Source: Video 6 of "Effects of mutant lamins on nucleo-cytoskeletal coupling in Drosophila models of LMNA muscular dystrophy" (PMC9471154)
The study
The authors express mutant lamins, or RNAi against LINC complex components (proteins that link the nucleus to the cytoskeleton), in Drosophila larval body wall muscles and test the mechanics of the muscle nuclei.

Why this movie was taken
It is one of the RNAi tests, with Luciferase RNAi as control. Muscle of a dissected third-instar larva, depleted of the SUN-domain protein Koi, is kept in buffer with Hoechst 33342, which labels DNA (grey, nuclei bright). A fine glass needle is inserted into the cytoskeleton about 10-15 µm from the edge of one nucleus and pulled 30 µm away from it at 2 µm/s, along the long axis of the fibre (roughly vertical in the image). Single panel, 20× objective with 1.6× Optivar; stated interval 5 s; no scale bar or clock.

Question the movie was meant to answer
When the cytoskeleton near a nucleus is pulled in Koi-depleted muscle, does the nucleus move or change shape, and how much?

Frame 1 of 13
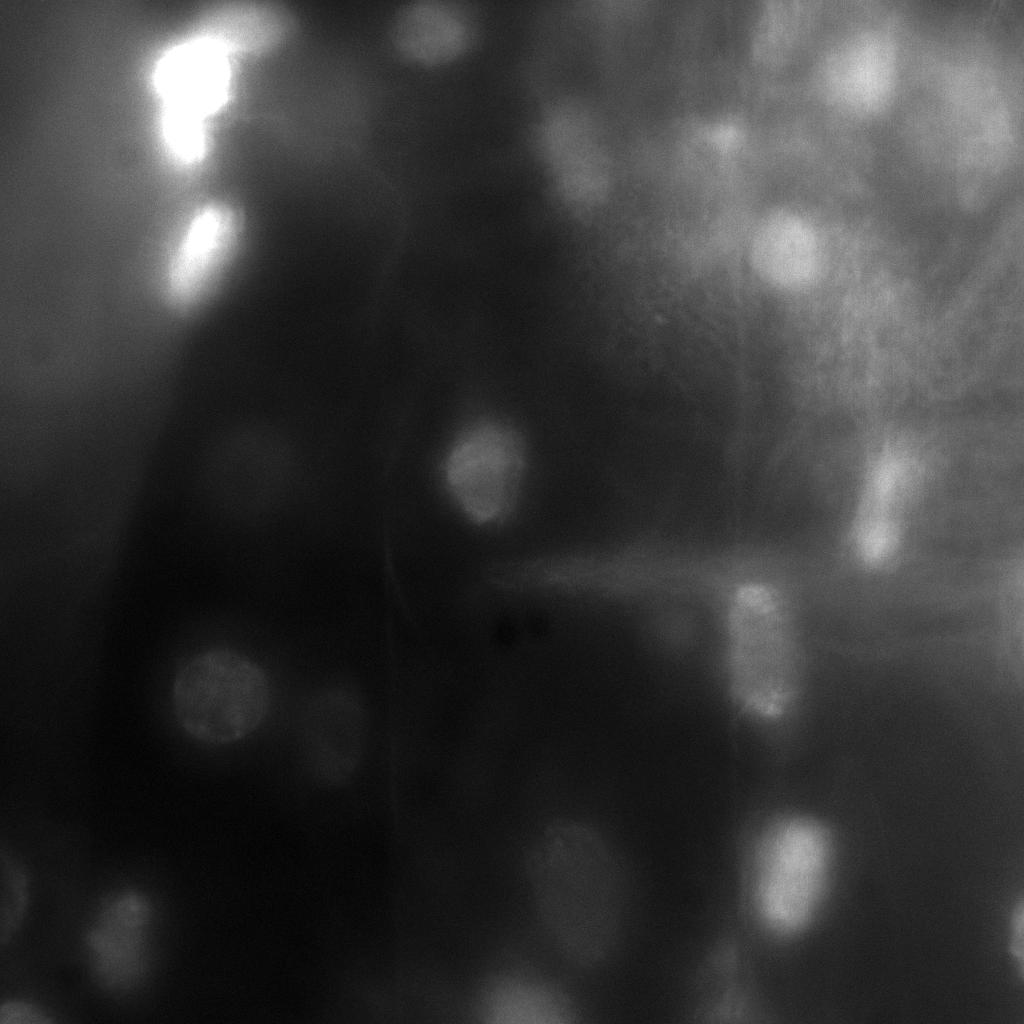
Each larval body wall muscle is a single multinucleate fibre, formed by cell fusion, with large polyploid nuclei held near its surface by a cytoskeleton of microtubules, actin and the contractile lattice. Normally the SUN protein Koi spans the inner nuclear membrane, binding lamins inside and the KASH proteins Klar and Msp300 in the space between the two membranes. These in turn reach the cytoskeleton, so a tug on the cytoplasm can be passed to the lamina and chromatin. RNAi has depleted Koi here, so the pull will test how much force still reaches a nucleus. Residual Koi, or the crowded cytoplasm itself, could still carry some of it.

The system appears to be at or near its starting state. Hoechst-stained DNA fills many separate nuclei, some blurred because they lie at other depths, and the brightest probably belong to overlying or neighbouring tissue. The faint tapering streak across the fibre is probably the needle. Its tip lies about half a nuclear length beyond one end of a compact oval nucleus near the centre, the likely target. That nucleus already tapers, its needle-facing part about a third narrower than its rear. With no earlier frame, this could be its resting shape or strain from needle insertion, so it serves as the baseline for movement and stretch.

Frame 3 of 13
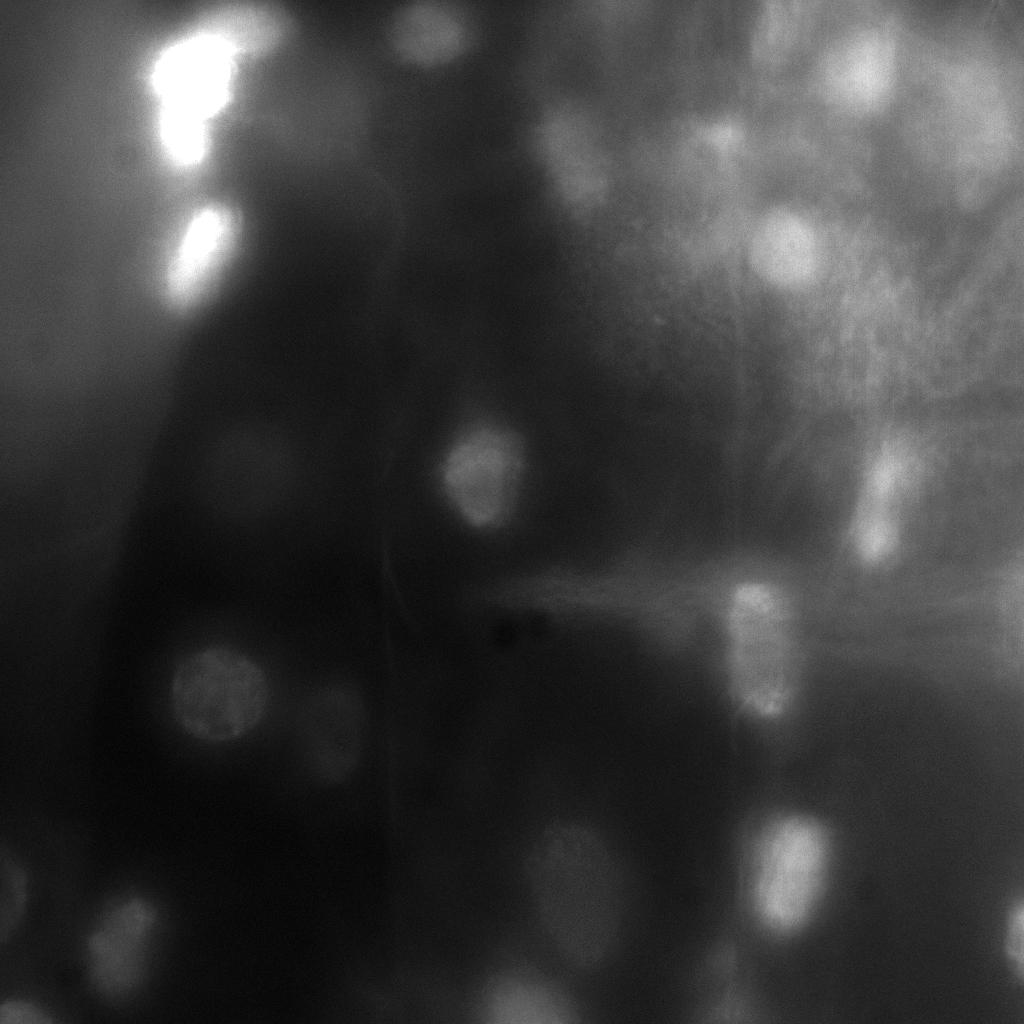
The pull on the muscle's cytoskeleton has just begun, and very little of its force is reaching the target nucleus. The needle holds its place at first, then shifts away from the nucleus along the fibre by about a fifth of the nucleus's length. This supports the earlier identification of the streak as the needle. The nucleus follows by only about a sixth of that distance, so the gap between them widens by roughly a third: the intervening cytoplasm is stretching or yielding around the tip. Nuclei to either side drift slightly the other way, so the target's small advance is probably a real response, and relative to them it amounts to about a quarter of the needle's step.

The nucleus keeps its compact outline, with no elongation. Because its narrow needle-facing side was there before the pull, it is not a product of this strain. Residual Koi, Koi-independent links or viscous drag from the cytoplasm could all transmit this small displacement, and so early a response cannot separate them.

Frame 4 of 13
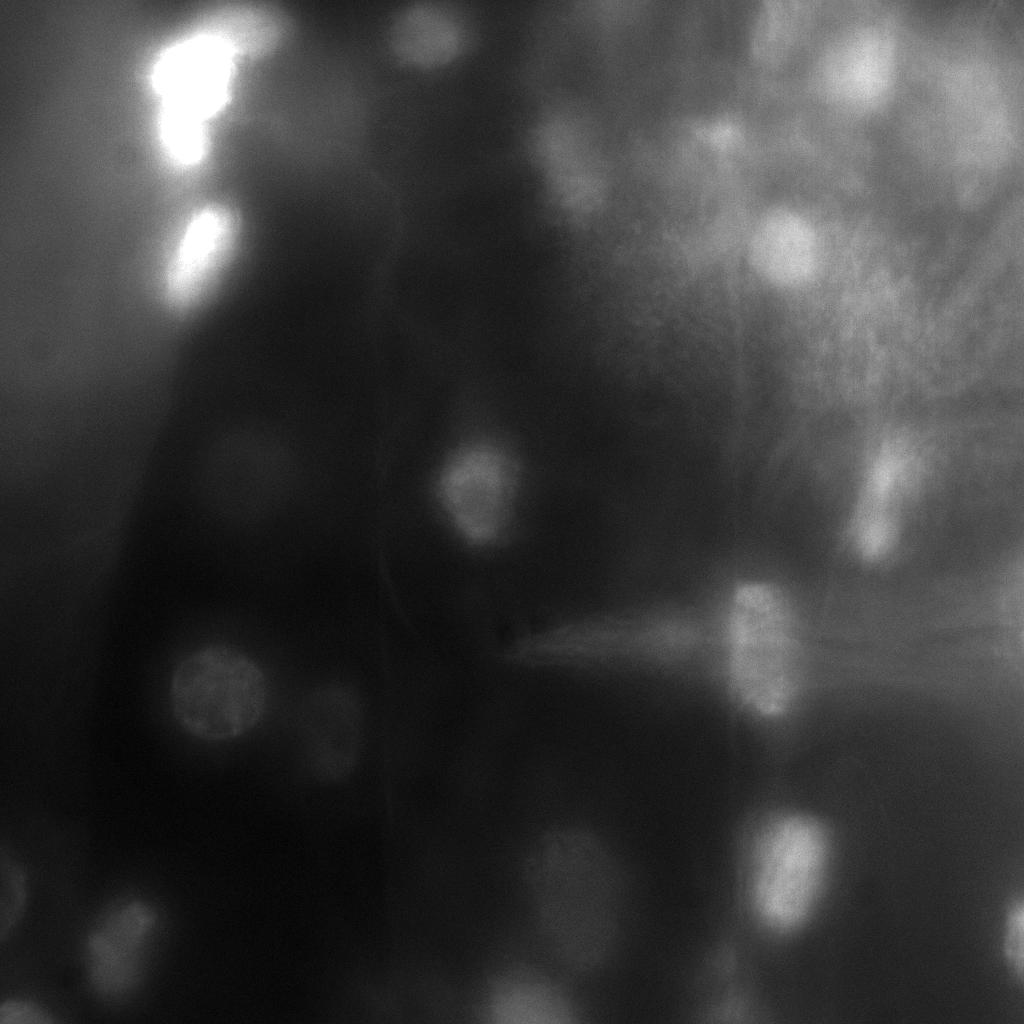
The target nucleus is being carried along the fibre after the needle without being stretched. The needle retreats by a little under half a nuclear length, and the nucleus advances about a third as far, roughly twice the share it took in the first step. Its near and far edges shift by similar amounts and its length is unchanged, so this is mostly translation. It may be slightly narrower, though a small focus change could do the same. The nuclei to either side barely move, so this is not a shift of the whole preparation. A blurred nucleus farther back along the fibre has begun to shift the same way by about a third as much as the target, so strain is starting to spread lengthwise.

The gap between needle and nucleus widens again, by about 40%, so most of the imposed displacement is still lost as the cytoplasm between them stretches, shears or slips past the tip. The force that does arrive is apparently too small, or too weakly resisted on the nucleus's far side, to lengthen its lamina and chromatin visibly. Loss of Koi tethers could explain both, but cytoplasmic drag or residual links could still carry the nucleus, and only the control can show whether coupling is reduced.

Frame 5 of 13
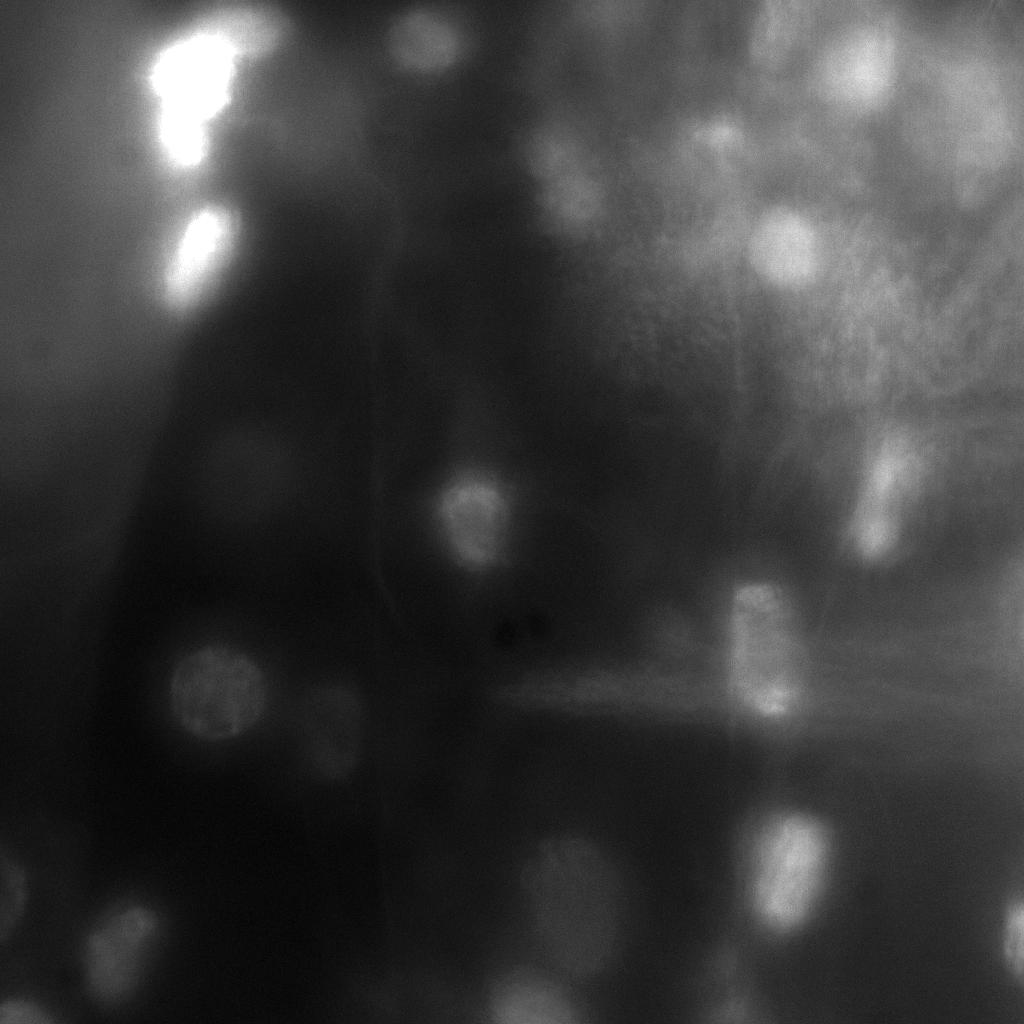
Strain in the cytoplasm is now reaching the target nucleus more efficiently. As the needle withdraws by about half a nuclear length, the nucleus follows by roughly half of that distance, against about a third before, and the gap widens by about a quarter. Slack in the intervening cytoskeleton has probably been taken up, so the stretched lattice now tows or drags the nucleus even with Koi depleted.

The nucleus still shows no elongation along the pull. Its far end advances a little more than its near end, so it looks about 7% shorter as well as narrower, with a clearer rim. Compression from behind could do this, but shrinking in both directions is more easily explained by a change of depth or tilt. A blurred nucleus farther back in the same fibre now moves with the pull by more than half as much as the target, while those to either side stay put, so strain is spreading along the fibre well beyond the nucleus next to the needle. Residual Koi or Koi-independent coupling could account for the towing.

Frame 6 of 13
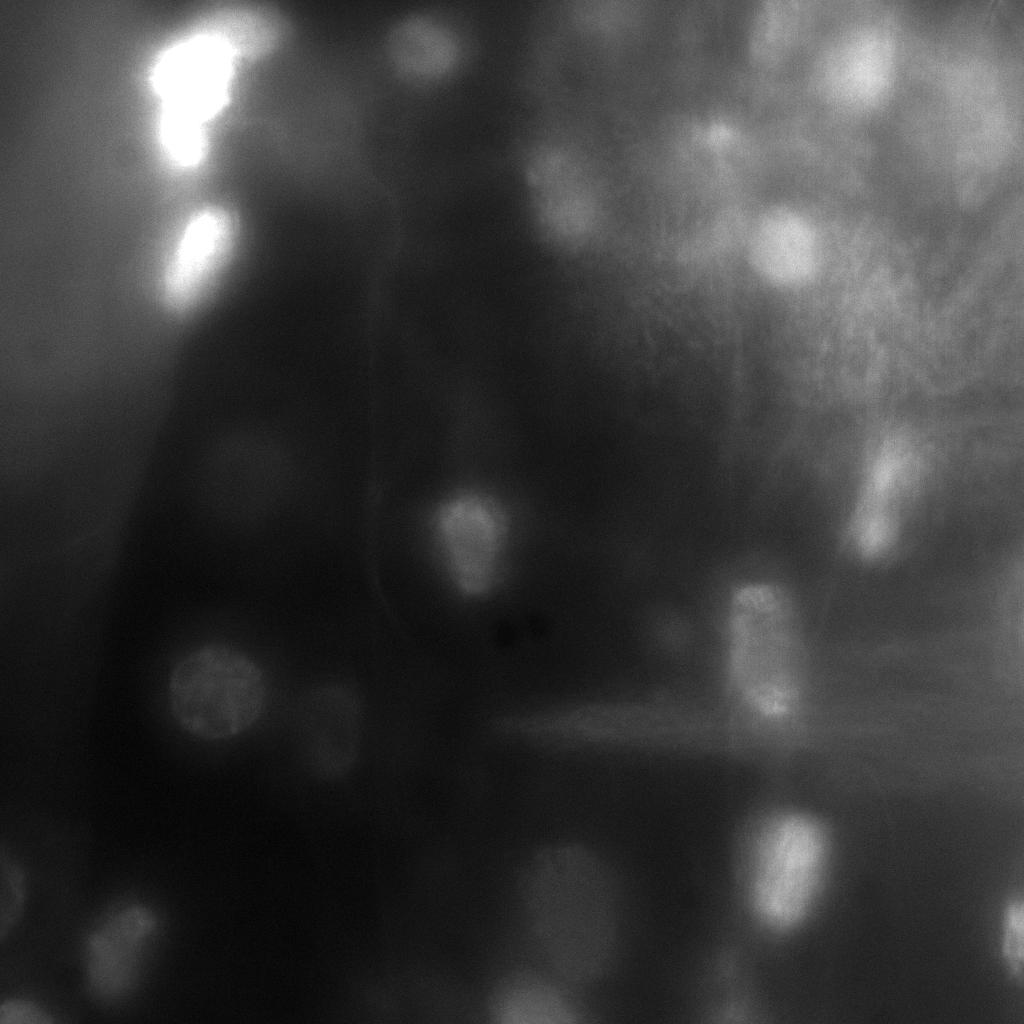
The cytoplasm between needle and nucleus now passes on most of the step, and the target nucleus is being towed and drawn to a sharper taper. The needle retreats by roughly a third of a nuclear length, and the nucleus's near edge follows by about 80% of that, so the gap widens only by about 5%. Its far edge advances somewhat less than 60% as far. The nucleus is therefore a little longer than in the previous frame, but this only returns it to about its starting length. What differs from the start is its width, about an eighth less, and a needle-facing end now only about half as wide as its rear, as if the front were drawn forward while the rear is held by surrounding cytoskeleton. Because it looked smaller last frame, a focus or tilt change could account for some of this.

The nucleus farther back along the fibre again moves with the pull, about two-thirds as far as the target in this step, while those alongside stay put. Strain is therefore distributed along the length of the fibre and is not confined to the region around the needle. Tightened lattice with residual Koi, other links or cytoplasmic drag could transmit this force.

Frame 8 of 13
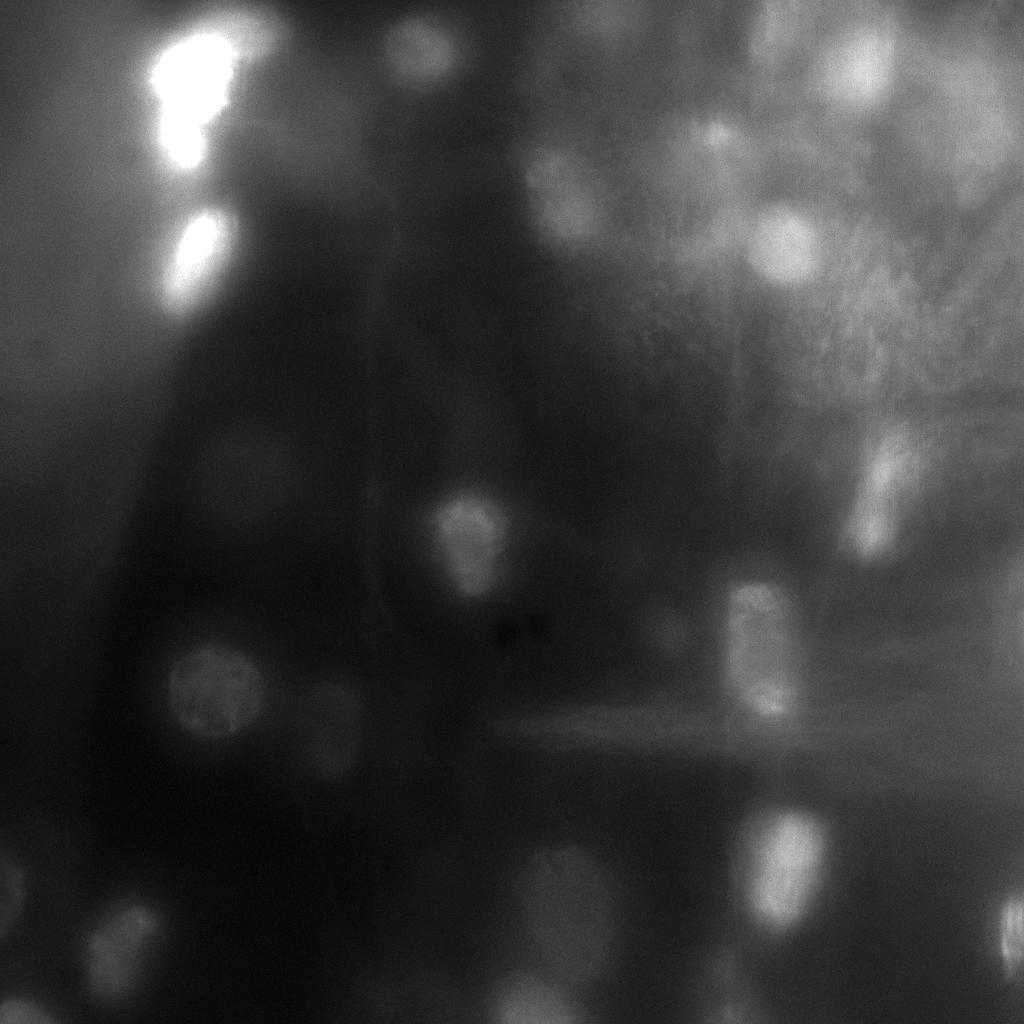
The stretched muscle cytoplasm is now in a static hold. The needle has stopped retreating, as expected if the 30 µm pull, about 15 s at the stated speed, is complete. The target nucleus stays where it was towed: neither end advances or recoils measurably, and its gap to the needle is unchanged. Only a very slight sideways drift remains, shared by several nuclei, so it is probably movement of the preparation.

Because motion stopped with the needle, there is no visible delayed creep of the nucleus over these roughly 10 s. Viscous drag would vanish once flow stopped, so if the cytoskeleton behind were pulling back elastically, something must still hold the nucleus forward, such as tensed lattice, residual Koi or other links. Alternatively, the cytoplasm may have rearranged and lost its tension. The narrowed, tapered shape persists with no change in length, making a momentary focus shift less likely, though a lasting tilt remains possible. Needle release would separate stored elastic strain from permanent rearrangement.

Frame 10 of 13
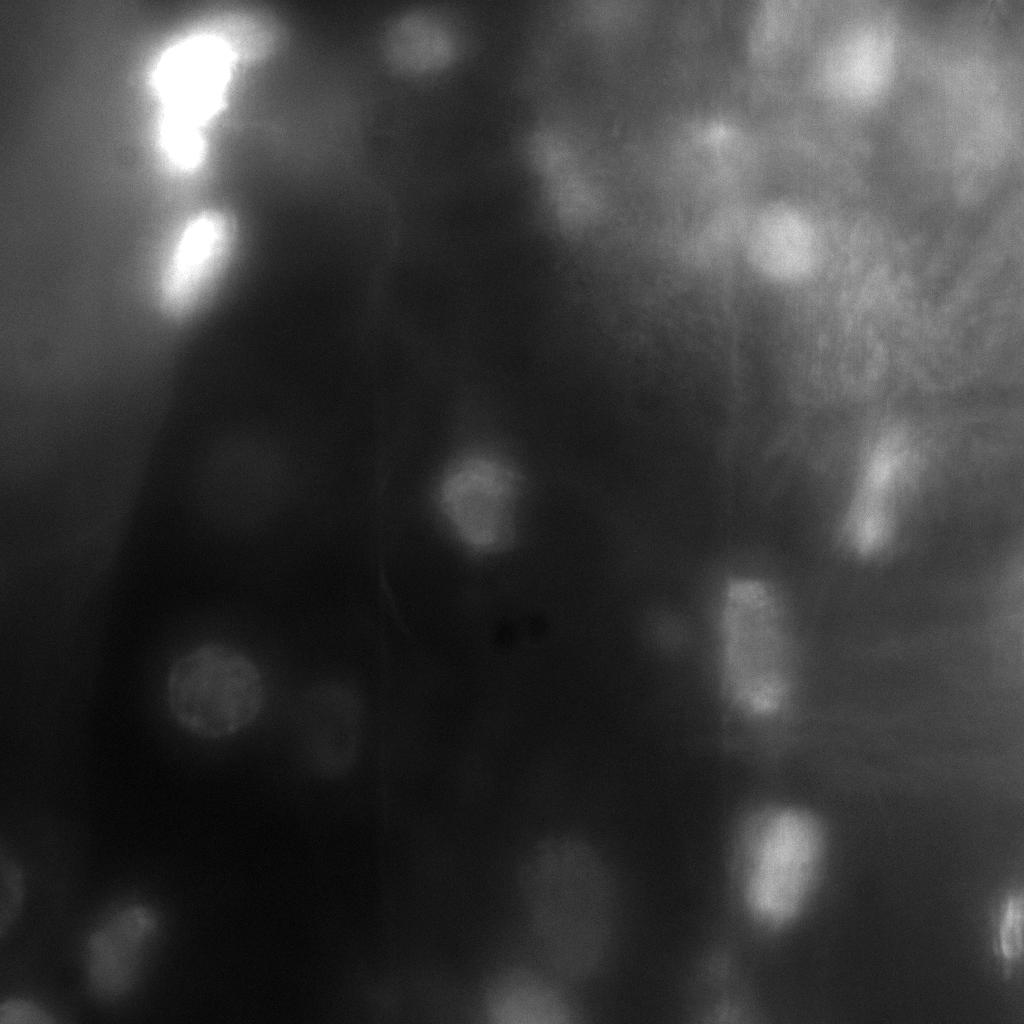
The stretched muscle cytoplasm has released stored elastic strain, and the target nucleus has sprung part of the way back. It held still with the needle through the next frame. Then, within a single 5 s interval, the needle disappeared, presumably lifted out of the fibre, and both nuclear ends retreated by about 40% of a nuclear length. The nucleus farther back in the fibre springs back too, about half as far, while nuclei alongside shift by only a few per cent as much. The recoil therefore belongs to the pulled fibre as a whole and is not a shift of the preparation. It favours the idea that the lattice was still tensed during the hold over full loss of tension.

The nucleus is now clearly wider, with a blunter front, but no shorter, consistent with a lamina and chromatin that had been mildly squeezed sideways and drawn to a taper and are now relaxing. Some tilt, refocusing or movement blur may contribute. It has recovered about 60% of its displacement, so the cytoskeleton may have partly yielded or may still be recovering slowly. Lattice recoil could carry the nucleus passively, so residual Koi need not be involved.

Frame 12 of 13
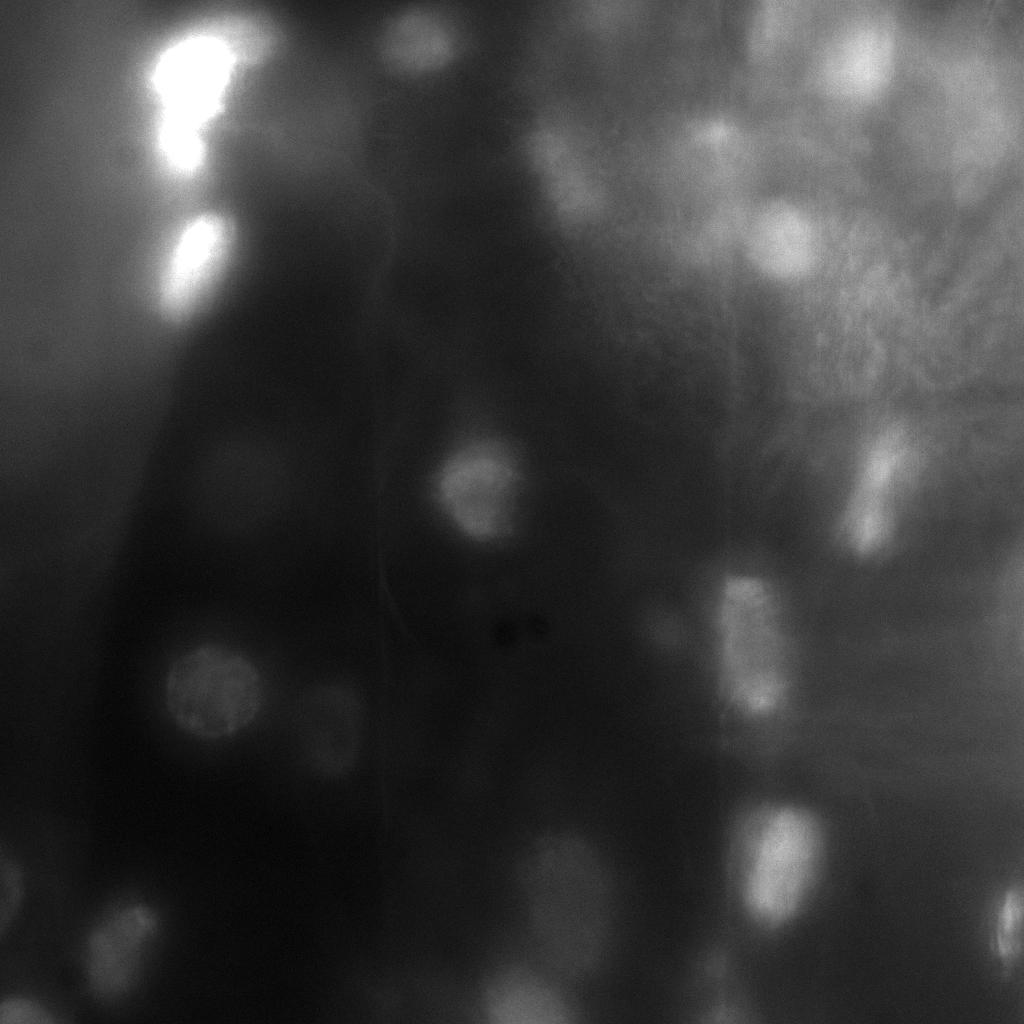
The muscle cytoplasm is still recovering from the pull, now by slow creep rather than a spring-back, and it carries the target nucleus with it. The nucleus retreats by roughly a tenth of its length over 10 s, about three-quarters of that in the first 5 s, compared with about 40% in the single interval of the release. Flanking nuclei shift by only a pixel or two, while the nucleus farther back in the fibre creeps back about half as far as the target, so most of this is recovery of the pulled fibre and not drift.

A fast recoil followed by slowing creep is typical of a viscoelastic material: tensed lattice snaps back, then remaining elastic strain probably relaxes against viscous cytoplasm. This supports the earlier suggestion of slow recovery. About three-quarters of the displacement is now regained, and the slowing hints that some may be permanent rearrangement.

The nucleus moves as a unit, with no clear further shape change. It keeps a taper toward the former needle site, much like its baseline, so lasting deformation from the pull is not evident. Passive carriage would not require Koi.

